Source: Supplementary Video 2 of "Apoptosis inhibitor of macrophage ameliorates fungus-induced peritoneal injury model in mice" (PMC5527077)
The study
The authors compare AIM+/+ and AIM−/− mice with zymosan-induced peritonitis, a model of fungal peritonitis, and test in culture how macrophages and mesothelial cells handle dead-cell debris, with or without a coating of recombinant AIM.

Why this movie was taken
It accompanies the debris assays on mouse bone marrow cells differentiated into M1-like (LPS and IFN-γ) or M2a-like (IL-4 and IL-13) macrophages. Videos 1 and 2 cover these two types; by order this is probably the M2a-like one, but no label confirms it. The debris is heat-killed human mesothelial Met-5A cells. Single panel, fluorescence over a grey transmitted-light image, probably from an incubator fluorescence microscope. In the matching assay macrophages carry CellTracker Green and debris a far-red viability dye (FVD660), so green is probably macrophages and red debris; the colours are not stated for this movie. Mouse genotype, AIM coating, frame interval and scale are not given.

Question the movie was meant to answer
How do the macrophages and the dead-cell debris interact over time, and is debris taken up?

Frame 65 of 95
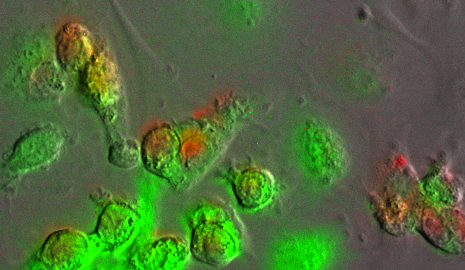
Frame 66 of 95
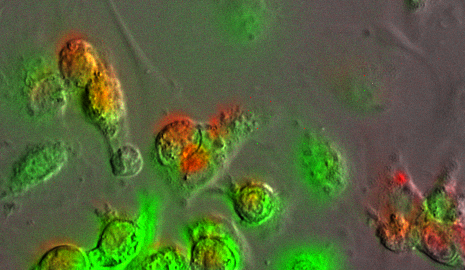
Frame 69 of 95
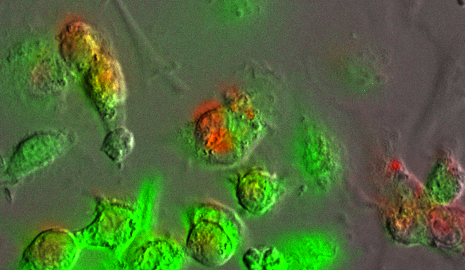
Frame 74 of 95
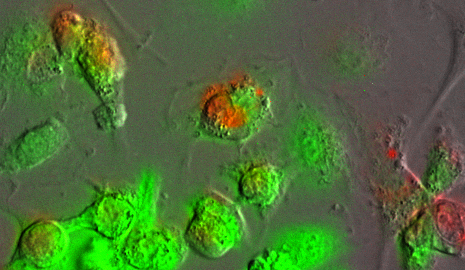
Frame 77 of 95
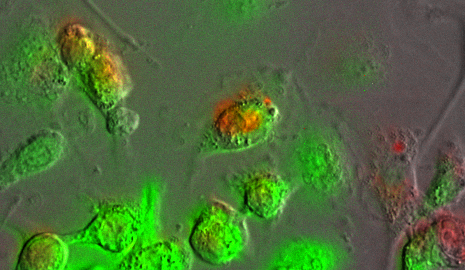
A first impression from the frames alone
A debris-loaded, CellTracker-positive cell merges into another macrophage and loses its own CellTracker signal: possible macrophage fusion or serial efferocytosis. Seen: at frame 62 the double-labelled cell is round, CellTracker-rich and joined to the bright stalk. By frames 65-66 it has left the stalk, overlaps the core and looks much poorer in CellTracker. By frames 69-77 its outline is lost and it moves with the sheet as one compact cell. Established: IL-4/IL-13 promote macrophage fusion into multinucleated giant cells, and macrophages can also ingest debris-laden cells. Inference: a cytosolic dye falling as two bodies become one fits cytoplasmic mixing into a thin sheet. It also fits ingestion of a dying macrophage that leaks dye. The notes treat this as packing of cargo, but the packed item was probably itself a macrophage. Alternatives are loss of glow from the stalk below, compression or overlap, or that the cell was really a debris body covered by macrophage membrane.

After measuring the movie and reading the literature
One macrophage seems to take another's dead cell
In a single event, a round body that looked like a debris-filled macrophage melting into another macrophage more probably is a dead cell pulled from one macrophage by another: its green tint falls and two separate red masses remain afterwards, but what the body was could not be tested.

What the movie cannot tell comes first. Nothing in it shows whether the absorbed body was debris or a macrophage, whether it was fully enclosed, or whether another macrophage gripped it: there is no depth, nuclear dye or second macrophage colour. A total-green balance was tried and was inconclusive.

The event, one of one followed, is real. A round red-and-green body leaves a bright green stalk between frames 64 and 65, rolls onto the red core of a thin macrophage sheet and travels with it. Its green falls from 118 to 65 between frames 62 and 68 as its red rises from 102 to 155. A neighbouring cell stays steady. Shifting or resizing the measuring disc leaves the green share separate: 0.42-0.64 before, 0.28-0.41 after.

An earlier body in the same sheet helps to explain this. It began as bare red debris, gained green on contact with macrophages (143 at frame 44), and fell to 58-76 by frames 56-63. So, in both of the two bodies followed into this sheet, apparent green fell; and in one, green was clearly borrowed. Some of the second body's green was glow from the stalk.

The two bodies do not visibly become one. Two red lobes, 23-28 pixels apart, were found in six of six late frames, one placed by eye, which makes fusion unlikely. Three results cut the other way. The centres close to 13 pixels at frames 69-70, so I cannot be sure which lobe is which. Green returns over the right lobe late on. The dip between lobes is weak in some frames.

I favour a dead cell pulled from one macrophage by another, at about 65%. That pull is inferred. The body was never seen bare, and the paper's flow plots show that red-and-green objects can equally be debris-loaded macrophages. A macrophage eating such a macrophage remains possible; Video 1 has one loosely similar event, and neither other movie repeats this one exactly.

The paper labels the movie as M2a-like macrophages engulfing debris. Its Figs 6 and 7 and Supplementary Fig. 6 show uptake, and I found no mention of fusion or hand-over. Exchange of dying cells, and wrestling over them, is documented for retinal glia and microglia. What is left is one possible example in cultured macrophages, of low interest.

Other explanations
1. The sheet eats a debris-loaded macrophage (serial efferocytosis), about 20%. For: B is red and green from the first frame; flow shows debris-loaded macrophages are common; Video 1 shows a red-cored body bleb and enter a neighbour. Against: no blebbing or swelling of B was seen; A, which began as bare debris, lost green likewise. Not excluded.
2. Only overlay: stalk glow, focus or channel offset, with B resting on the sheet and not enclosed, about 12%. For: glow at the empty position; jitter, red offset; late return of green on the right lobe; no z. Against: the fall survives disc shifts, cell C is steady, A's fall had no stalk beside it, B travels with the sheet to the end.
3. Macrophage fusion, about 3%. For: IL-4/IL-13 culture promotes fusion (established); lobe identity is uncertain at f69-70. Against: two compact red lobes persist and the left one stays green-poor (G 54-69 at f77-95). Nuclei cannot be counted, so it is untested, not disproved.

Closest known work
Nearest, PMC10820749 (opened): live imaging in zebrafish retina; Müller glia enwrap dying cells, microglia then take them, with 'wrestling for targets', lateral passing of cargo and donor material carried along. Same: a corpse held by one phagocyte ends with another. Left as new: at most one unquantified example between two cultured macrophages with heat-killed debris and one shared dye.
PMC7612538 (opened): macrophages take up successive corpses while staying motile; no hand-over in the passages read.
PMC4675895 (opened): IL-4-induced fused macrophages take up large material better; relevant to the fusion rival only.
PMC9302974 (abstract only): live fungus transferring between macrophages by expulsion and re-uptake.
PMC9592609 (abstract only): microglia can engulf microglial debris in vitro; relevant to serial efferocytosis.

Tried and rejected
Bleaching or display drift: rejected for B's fall, cell C steady, though background G median rises from 87 to 104. Disc placement: fall survives 27 placements per frame. Green wholly stalk glow: not the full cause. Total-green balance: inconclusive. Stalk-side versus far-side green in B: no gradient toward the stalk (f62: 116 against 138); this speaks against simple glow, but also gives no support to a cup held from the stalk side. Later parting of the two bodies: they never part. Secure identity of the late lobes: failed, centres close to 13 px at f69-70.

